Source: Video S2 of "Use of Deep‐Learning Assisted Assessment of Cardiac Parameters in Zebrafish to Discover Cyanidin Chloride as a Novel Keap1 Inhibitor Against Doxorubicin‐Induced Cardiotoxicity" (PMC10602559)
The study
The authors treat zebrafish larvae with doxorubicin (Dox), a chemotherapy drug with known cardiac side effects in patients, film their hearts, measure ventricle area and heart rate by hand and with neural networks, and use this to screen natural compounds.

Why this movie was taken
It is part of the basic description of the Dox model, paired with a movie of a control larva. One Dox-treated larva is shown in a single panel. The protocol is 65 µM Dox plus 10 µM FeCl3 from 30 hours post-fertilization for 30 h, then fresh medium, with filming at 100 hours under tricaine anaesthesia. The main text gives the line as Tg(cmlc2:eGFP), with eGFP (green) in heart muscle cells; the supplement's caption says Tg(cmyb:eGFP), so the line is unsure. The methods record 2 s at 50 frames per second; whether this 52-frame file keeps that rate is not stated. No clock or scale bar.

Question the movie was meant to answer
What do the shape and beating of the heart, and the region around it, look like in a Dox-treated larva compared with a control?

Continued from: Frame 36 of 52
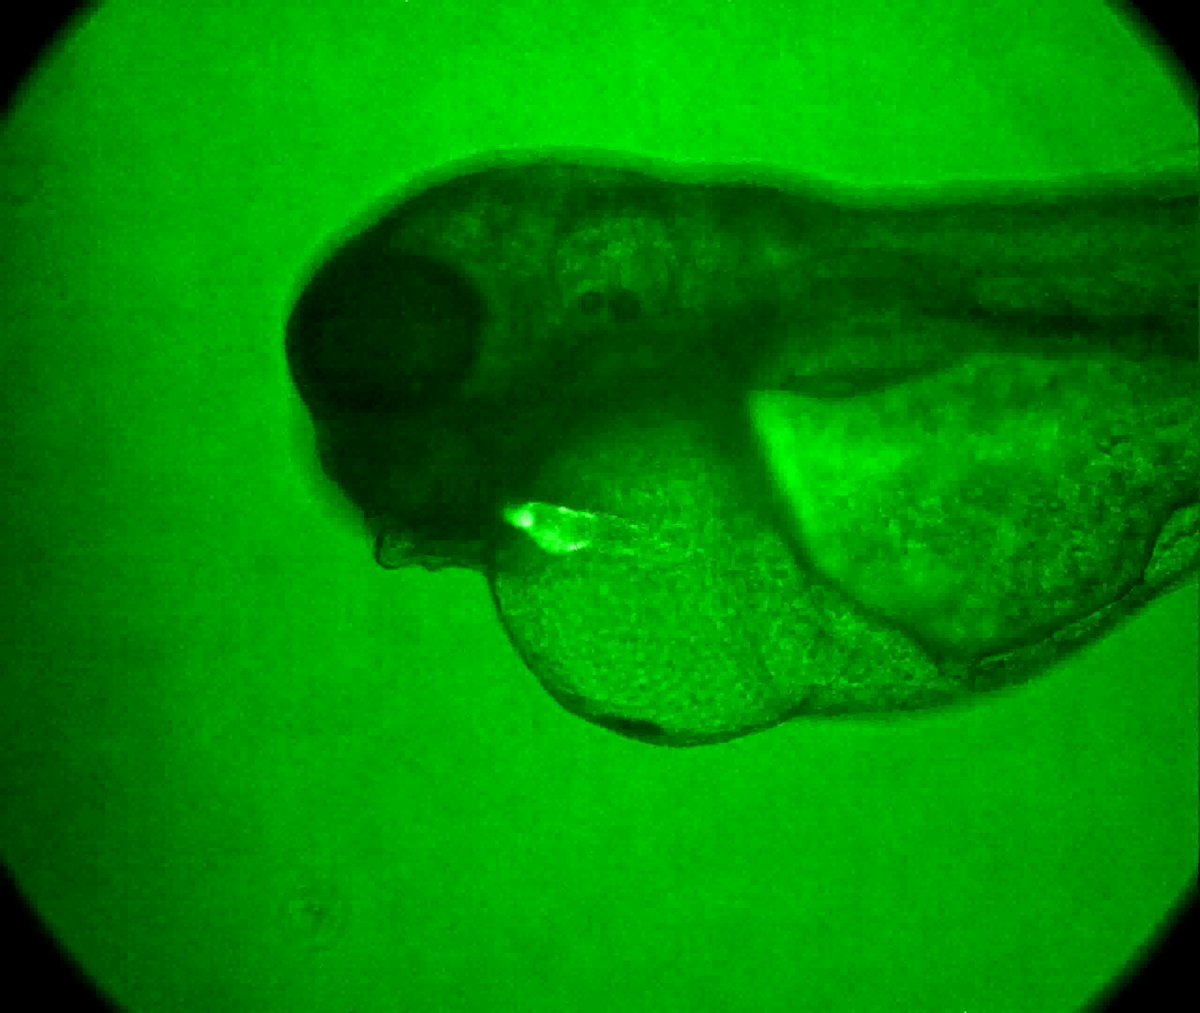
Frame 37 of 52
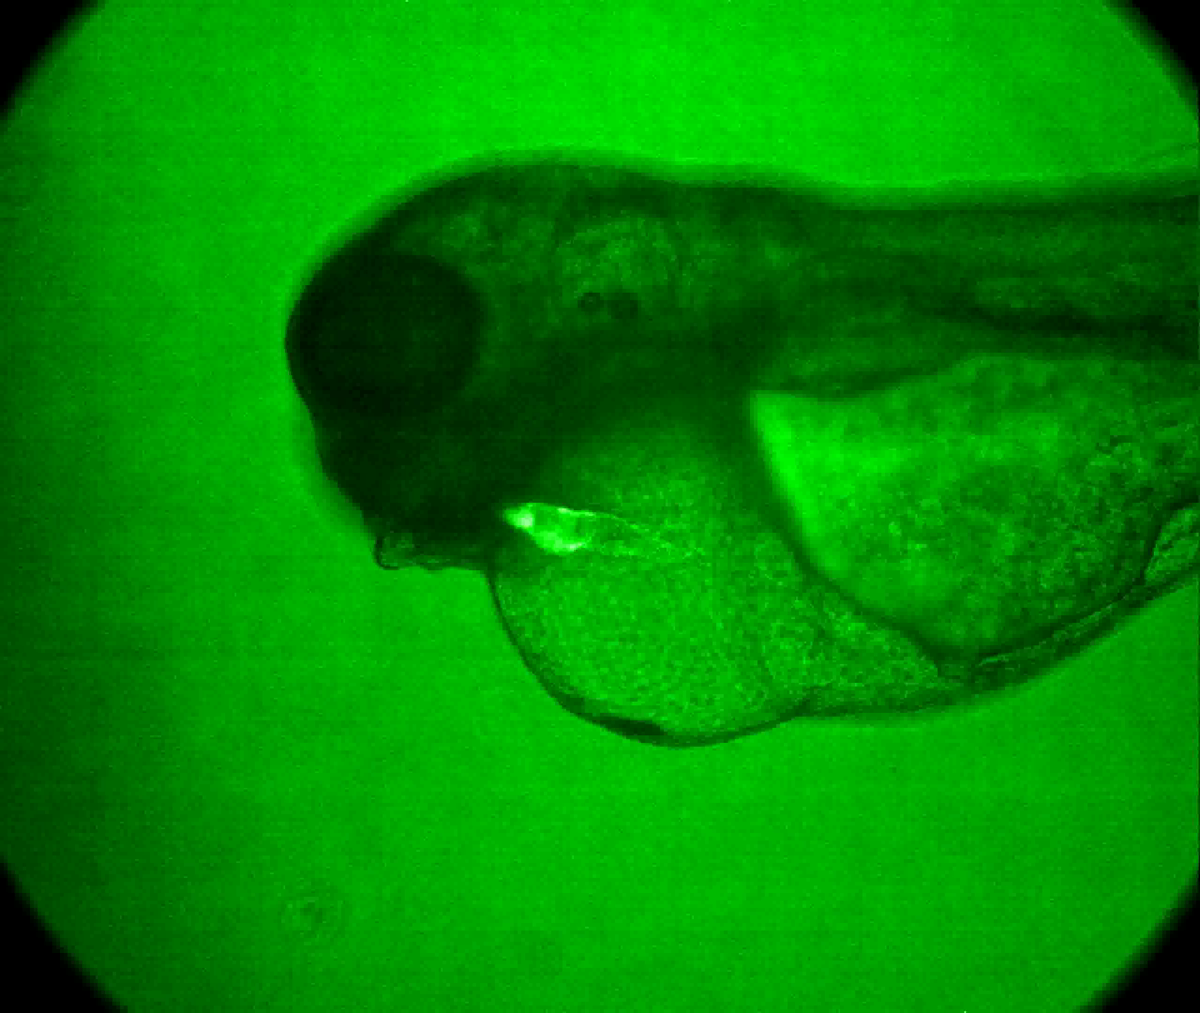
The ventricle is at or near the end of its contraction: compared with frame 36 it keeps its blunt form, its fixed front tip and its raised, rounded lower wall, with at most a slight further shortening. The atrial strand keeps its arched upper wall, as in the short form of earlier beats. In those beats this form lasted several frames before the next atrial step, so the heart is probably entering its pause.

The strand's walls look more continuous in this frame, but the ear outline and other still tissue change in the same frame, so an image-quality change explains this better than atrial filling. The walls remain faint and extended, consistent with a stretched atrium, while the oedema persists.

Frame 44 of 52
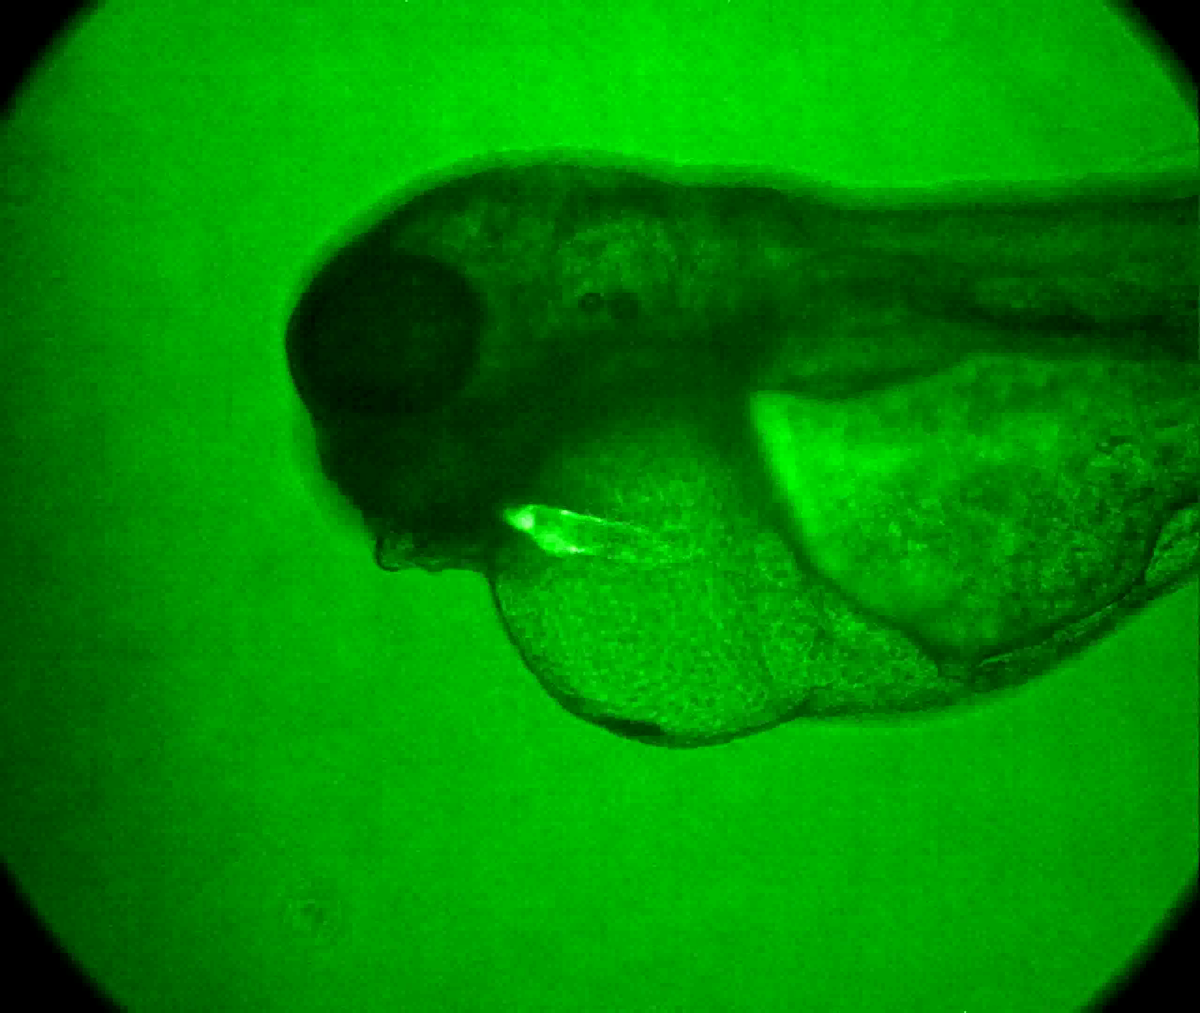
The ventricle has again gone from its blunt form to the tapered one, and by frame 44 it is already rounding toward the next contraction. The blunt chamber and arched atrial wall persist with little change through frame 40. Between frames 40 and 41 the atrial wall drops flat and the rear of the ventricle lengthens, probably an atrial beat; the tapered form is longest at about frames 42 to 43, and at frame 44 the strand's wall starts to lift while the ventricle's lower wall stays bowed outward. The front tip stays fixed and the ear stones keep the same sharpness, which makes a focus shift a weak explanation.

The atrial steps at frames 19, 30 and 41 are 11 frames apart, so the rhythm is regular over these beats. At 50 frames per second this would be about 270 beats per minute, implausibly fast for an anaesthetized larva of this stage, so the file was probably resampled. The stroke remains shallow, with the heart still tethered and stretched within the oedema.

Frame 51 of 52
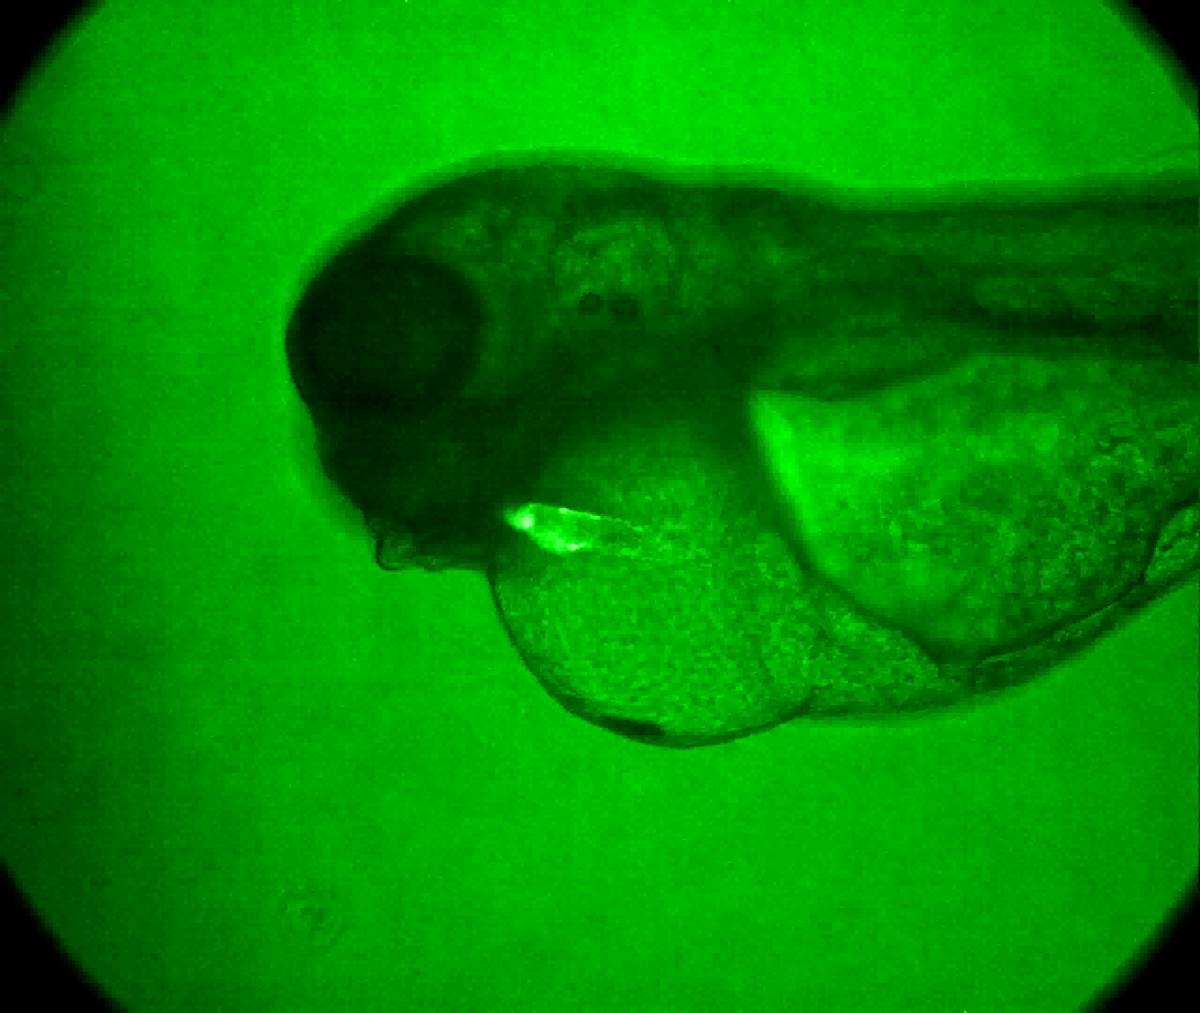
The ventricle has contracted once more and is resting in its short form. At frames 44 to 46 its rear is rounded, with a thick kink in the upper wall where it meets the atrium; by frames 47 to 48 the rear border has retracted, the lower wall has risen, and the atrial strand has regained its arch. From there to frame 51 the short form changes little, apart from a slight creep of the upper wall back along the strand. The front tip is still anchored.

Contraction therefore continues without visible slowing, and each beat so far shows the same order: sudden atrial step, longer ventricle, rounding, shortening, pause. The cycle is about 11 frames. If the 52 frames span the 2 s recording, that is roughly 140 beats per minute, a plausible rate, though this is a guess. The movie shows shallow shape changes but neither lumen volume nor blood flow, so how much blood each beat moves is unknown. The oedema persists; its cause cannot be settled here.

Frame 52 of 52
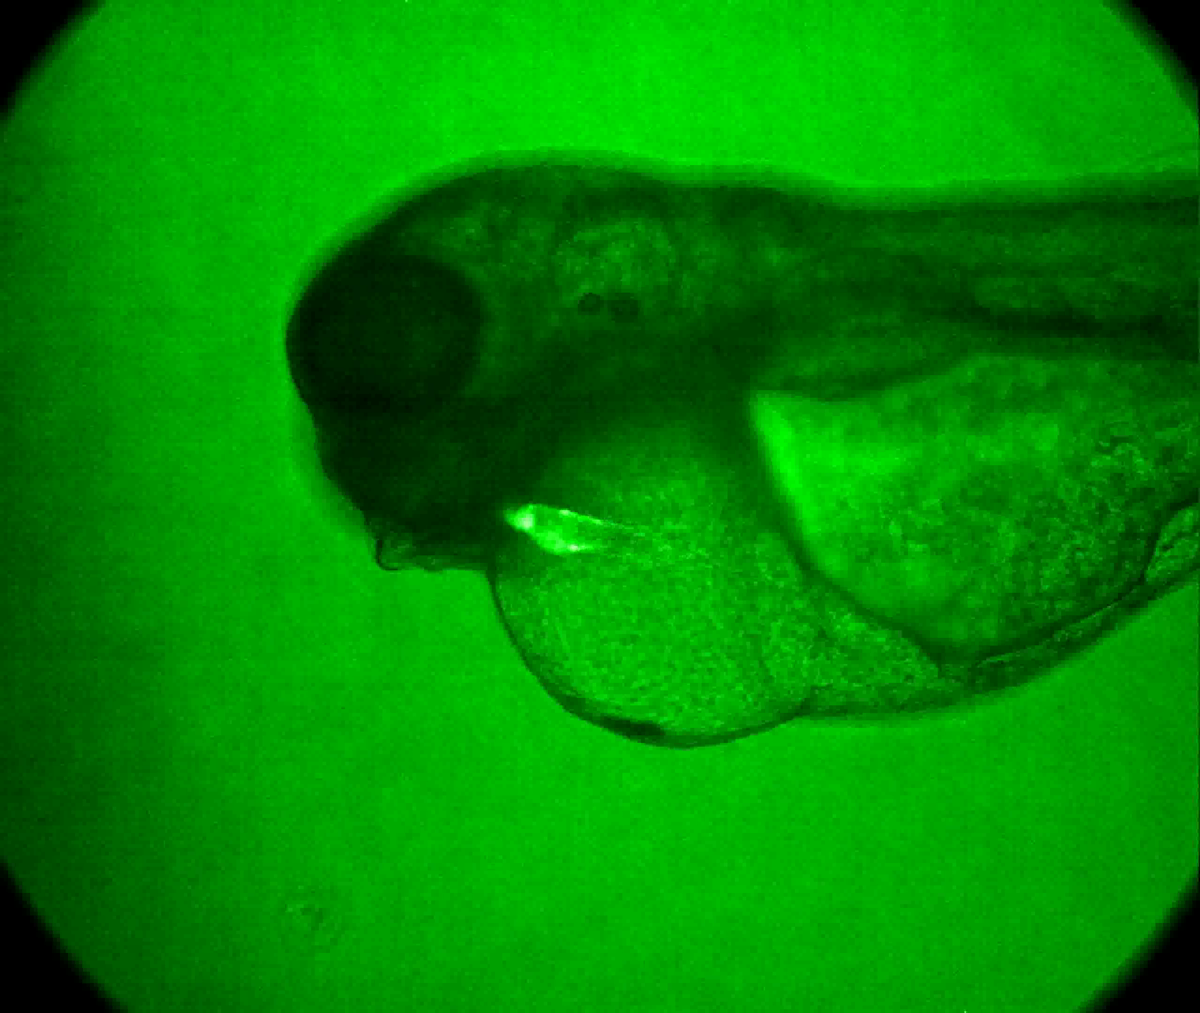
A new beat starts in this last step. The arched upper wall of the atrial strand drops and straightens, and the ventricle's upper wall slopes down and back along it, so the short chamber of frame 51 becomes the tapered form. The front tip stays behind the jaw. The same single-step change came at frames 19, 30 and 41, so this one arrives 11 frames after the last and is probably another atrial contraction pushing blood into the ventricle; the movie ends before the ventricle can respond.

The arrival on schedule shows that rhythm is preserved to the end. What the movie supports is a small, stretched heart that beats regularly, with shallow shape changes, inside a severely swollen pericardial sac. Whether weak muscle caused the oedema, or the oedema distorted the heart, cannot be told here.

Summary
A larval zebrafish heart normally fills its atrium from veins over the yolk, then passes blood to the ventricle, which ejects it toward the gills and body. From frame 1 to frame 52, this Dox-treated heart lies in a grossly swollen pericardial sac. The eGFP marks a small, compact chamber, probably the ventricle, anchored behind the jaw; a faint, two-walled strand, probably a stretched atrium, runs toward the yolk.

The muscle beats regularly throughout, about once every 11 frames. Each beat begins with a sudden step near frames 8, 19, 30, 41 and 52, when the arched upper wall of the strand drops flat and the ventricle lengthens into a tapered form. The ventricle then rounds out (near 11 to 12, 22 to 23, 33 to 34 and 44 to 45), shortens over the next few frames, and rests in a blunt form until the next step. This order fits atrial contraction, ventricular filling, ventricular contraction and a pause. It is the likelier reading but not proven, because the lumen is not resolved. The oedema does not visibly change, as expected over a few beats. Dox damage to growing heart muscle could explain this state, but the movie does not show the cause.

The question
The movie and its control answer this partly. In the control larva the two chambers sit side by side against the yolk, both bright with eGFP, in a thin pericardial space. In the Dox larva the heart is small and drawn out, and fluid separates it from the yolk; frames 1 and 52 show this well. The Dox heart beats regularly, but changes its outline only slightly, as frames 25, 30, 34, 36, 41 and 47 show. The control cycle takes about 9 frames against about 11 here, so the Dox heart is about a fifth slower if both files run at the same frame rate. If each spans the 2 s recording, the rates are roughly 170 and 140 beats per minute, but that timing is a guess. Other work also reports a lower heart rate, lower ejection fraction and pericardial oedema in Dox-treated zebrafish larvae (PMC12517584). Ejection and chamber volume cannot be measured here, and one larva of each kind cannot attribute the difference to Dox; more larvae are needed, with tricaine and FeCl3 matched.

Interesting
First, the heart looks stretched into a line. Looping may have failed, or oedema may have pulled a looped heart straight. I am fairly sure of the shape, not the cause. Filming from 30 hours would show which comes first; draining the sac would test whether the shape recovers.

Second, the atrium's eGFP is much fainter than the ventricle's. A dimmer atrium is partly normal, because its wall is thinner (PMC8771564), but in the control movie both chambers are bright. The Dox atrium could be thinned by stretch, have lost muscle, express the reporter weakly, or simply be out of focus. Confidence is low. Confocal stacks with an atrial myosin stain and cardiomyocyte counts would separate these.

Third, the lower jaw looks short and set back beneath the eye, whereas the control's reaches forward of it. This could mean delayed or generally toxic development rather than a purely cardiac effect. Confidence is moderate. The yolk gives no such support, since the control's is also large, and neither larva shows an obviously inflated swim bladder. Stage-matched controls and cartilage staining would help, as would comparison with larvae whose heartbeat is blocked without Dox.

